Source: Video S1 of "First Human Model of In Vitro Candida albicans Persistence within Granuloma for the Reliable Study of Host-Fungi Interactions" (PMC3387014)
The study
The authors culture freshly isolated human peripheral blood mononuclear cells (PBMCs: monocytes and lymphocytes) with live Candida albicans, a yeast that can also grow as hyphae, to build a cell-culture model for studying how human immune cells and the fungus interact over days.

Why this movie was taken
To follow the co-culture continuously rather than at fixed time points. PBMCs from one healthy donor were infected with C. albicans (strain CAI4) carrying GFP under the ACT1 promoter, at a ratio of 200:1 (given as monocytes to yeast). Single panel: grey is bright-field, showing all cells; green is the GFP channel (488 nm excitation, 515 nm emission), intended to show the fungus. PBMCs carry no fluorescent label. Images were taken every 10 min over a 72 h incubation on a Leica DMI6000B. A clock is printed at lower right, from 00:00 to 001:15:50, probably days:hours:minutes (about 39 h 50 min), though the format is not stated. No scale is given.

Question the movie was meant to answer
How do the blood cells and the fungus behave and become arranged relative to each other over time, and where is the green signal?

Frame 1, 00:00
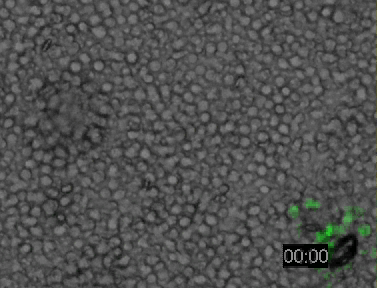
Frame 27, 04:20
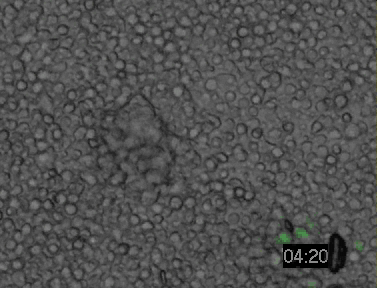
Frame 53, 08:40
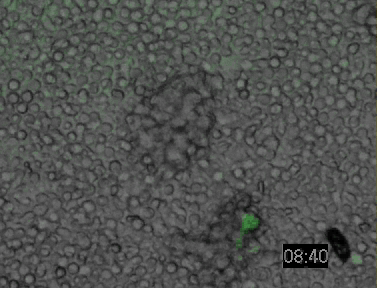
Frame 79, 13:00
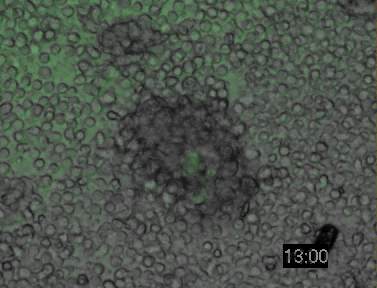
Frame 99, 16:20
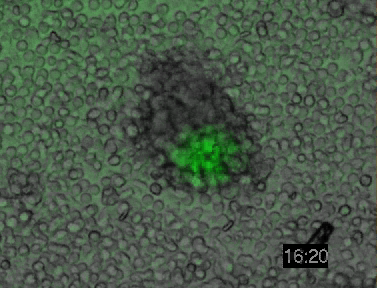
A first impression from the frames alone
A GFP-free cluster and the GFP-bearing mass converge, and long-range travel stops after they meet. Seen: the starting cluster moves across the layer as a group toward the side holding GFP. The GFP-bearing mass also moves inward, and they meet at 09:10-09:50. The merged aggregate then stays near one place for the remaining 30 h, although its border keeps changing. A dark object in the same field moves much less, so stage drift cannot explain most of the approach. Inference: whole clusters may follow a gradient, or contract a shared adhesive layer, with fungal contact ending the search. Single-cell recruitment is the usual picture; migration of a preformed multicellular group would be another way to build a granuloma-like structure.

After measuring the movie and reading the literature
Two immune-cell clusters meet and fuse around Candida
In one culture of human blood cells with Candida, a cell cluster with no visible fungus and a fungus-bearing cluster moved together and fused, with the fungus-bearing one making most of the last move; the paper itself reports that forming granulomas generally fuse.

The tests that would settle the cause do not exist here: no uninfected or killed-yeast movie, no second pair, and no usable measure of flow in the cell layer. What follows concerns one movie, one pair of clusters and two fusion events.

A diffuse cluster of blood cells with no visible green signal starts at the left; green-marked fungus sits in a smaller cell mass at lower right. They move together and join at 09:00-09:20. The cluster is real: contrast on its track averages 6.0 grey levels against at most 0.43 on shifted tracks, and a rod in the same field stays within about 13 px, so drift is not the cause. Up to frame 55 the two sides contributed almost equally, 98 and 94 px.

The timing is less simple than cluster seeks fungus, then stops. The cluster gained 95 px toward the fungus by 04:30, made only 5 px net in the next 3.7 h, and regained ground in the last two hours. In the 50 min before contact the fungal mass moved 49 px and the cluster 13 px, the latter within tracker error. Hourly displacement fell from 30.6 to 16.6 px before contact, then to 13.0 and 7.7 px; the tracking methods differ before and after, so I claim only that slowing began earlier and that the merged body travels less.

Some measurements speak against plain wandering. Headings lean toward the fungal mass (p = 0.04 against random headings, p = 0.10 against a persistent walk), and the last two hourly steps aim almost straight at it. Attraction, by fungus or between clusters, is therefore not excluded. I favour ordinary fusion that needs no fungal guidance, because a third cluster with no distinct green signal also joins at about 13:40-14:20, making 2 of 2 meetings that end in fusion. That joint body already held fungus, so this does not rule fungus out. Whether the same cells travelled together is unproven: texture persistence in the cluster is barely above background, 0.25 against 0.21. "Fungus-free" is also uncertain, since signal inside the aggregate flares and fades.

The paper already reports that fusion of two still-forming granulomas was generally observed in all donors, citing this movie. Fig. 3A begins after contact; I found no tracks. A later study with the same reporter strain reports fusion again, and moving lymphocyte clusters and attracted tumour clusters are known. The three other movies opened are fixed 3D views.

What remains new is a kinetic detail from one pair. Tracking many pairs, with and without yeast, would show whether clusters attract one another.

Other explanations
1. A follows a gradient from fungus, contact ends the search (about 15%). For: +95 px toward B in frames 7-28; last two hourly cosines 0.94 and 1.00; mean 0.40, p = 0.04; the merged body travels less. Against: -2 and -14 px in frames 31-43; p = 0.10 against a persistent walk; B makes most of the last move; slowing begins before contact. N = 1, no control.
2. Attraction between clusters, independent of fungus: part of the 70% above, about 25% by itself. For: both move; a third cluster joins the aggregate. Against: no test separates it from rival 1 or from chance.
3. Contraction of a shared adhesive layer (about 10%). For: B's steps rise from a median of 4.5 to 4-25 px per 10 min and dark material lies between the bodies in frames 55-57. Against: the nearby rod did not follow. Layer flow not measurable.
4. Stage drift or other artefact (under 5%): the rod stays put.
Separate question: whether A translates or is a density patch with changing cells. NCC 0.25 in A against 0.21 in background, 0.46 in the merged body, so "moves as a group" is not shown for its cells.

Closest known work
Nearest: PMC3387014 (source; opened, passages), same movie, reports fusion of two still-forming granulomas in all donors. Left as new: only the kinetics of one pair, including that the GFP-bearing mass made most of the last move.
PMC5203659 (opened, passages): same reporter strain; time-lapse shows fusion of compact immune infiltrates around filaments. Differs: PMNs included, filaments present, no tracking in passages read.
PMC5895587 (opened, passages): B-lymphocyte clusters with collective chemotaxis; fusion and fission counted. Differs: one cell type, no fungus.
PMC4607978 (opened, passages): tumour clusters move toward each other and coalesce, modelled by a diffusible attractant. Differs: cancer cells in 3D gel.
PMC5004613 (opened, passages): PBMC aggregates with mycobacteria; no cluster fusion in the passages searched.
PMC7184738 (opened, passages): neutrophil swarms on Candida; no merging in the passages searched.

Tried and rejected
- Layer flow by cross-correlation: early peaks about 0.03-0.06, no usable answer, although an imposed shift was recovered.
- Raw darkness map: too noisy; replaced by path tracking with 24 settings and a shifted-track control.
- First GFP tracker jumped to a second GFP group (frames 16-25); redone excluding that region. The timer label hides part of B, so B's early position is approximate.
- "A stopped long before contact": narrowed, because A regained +12 and +18 px toward B in frames 43-55.
- "A is fungus-free": not safe. GFP inside the aggregate was faint through 15:40, bright at 16:10-17:10, nearly gone by 19:30; green excess over the field rises from 0.8 to 42.6.
- Not run: repeating the A and B shares separately for each of the 24 tracker settings.

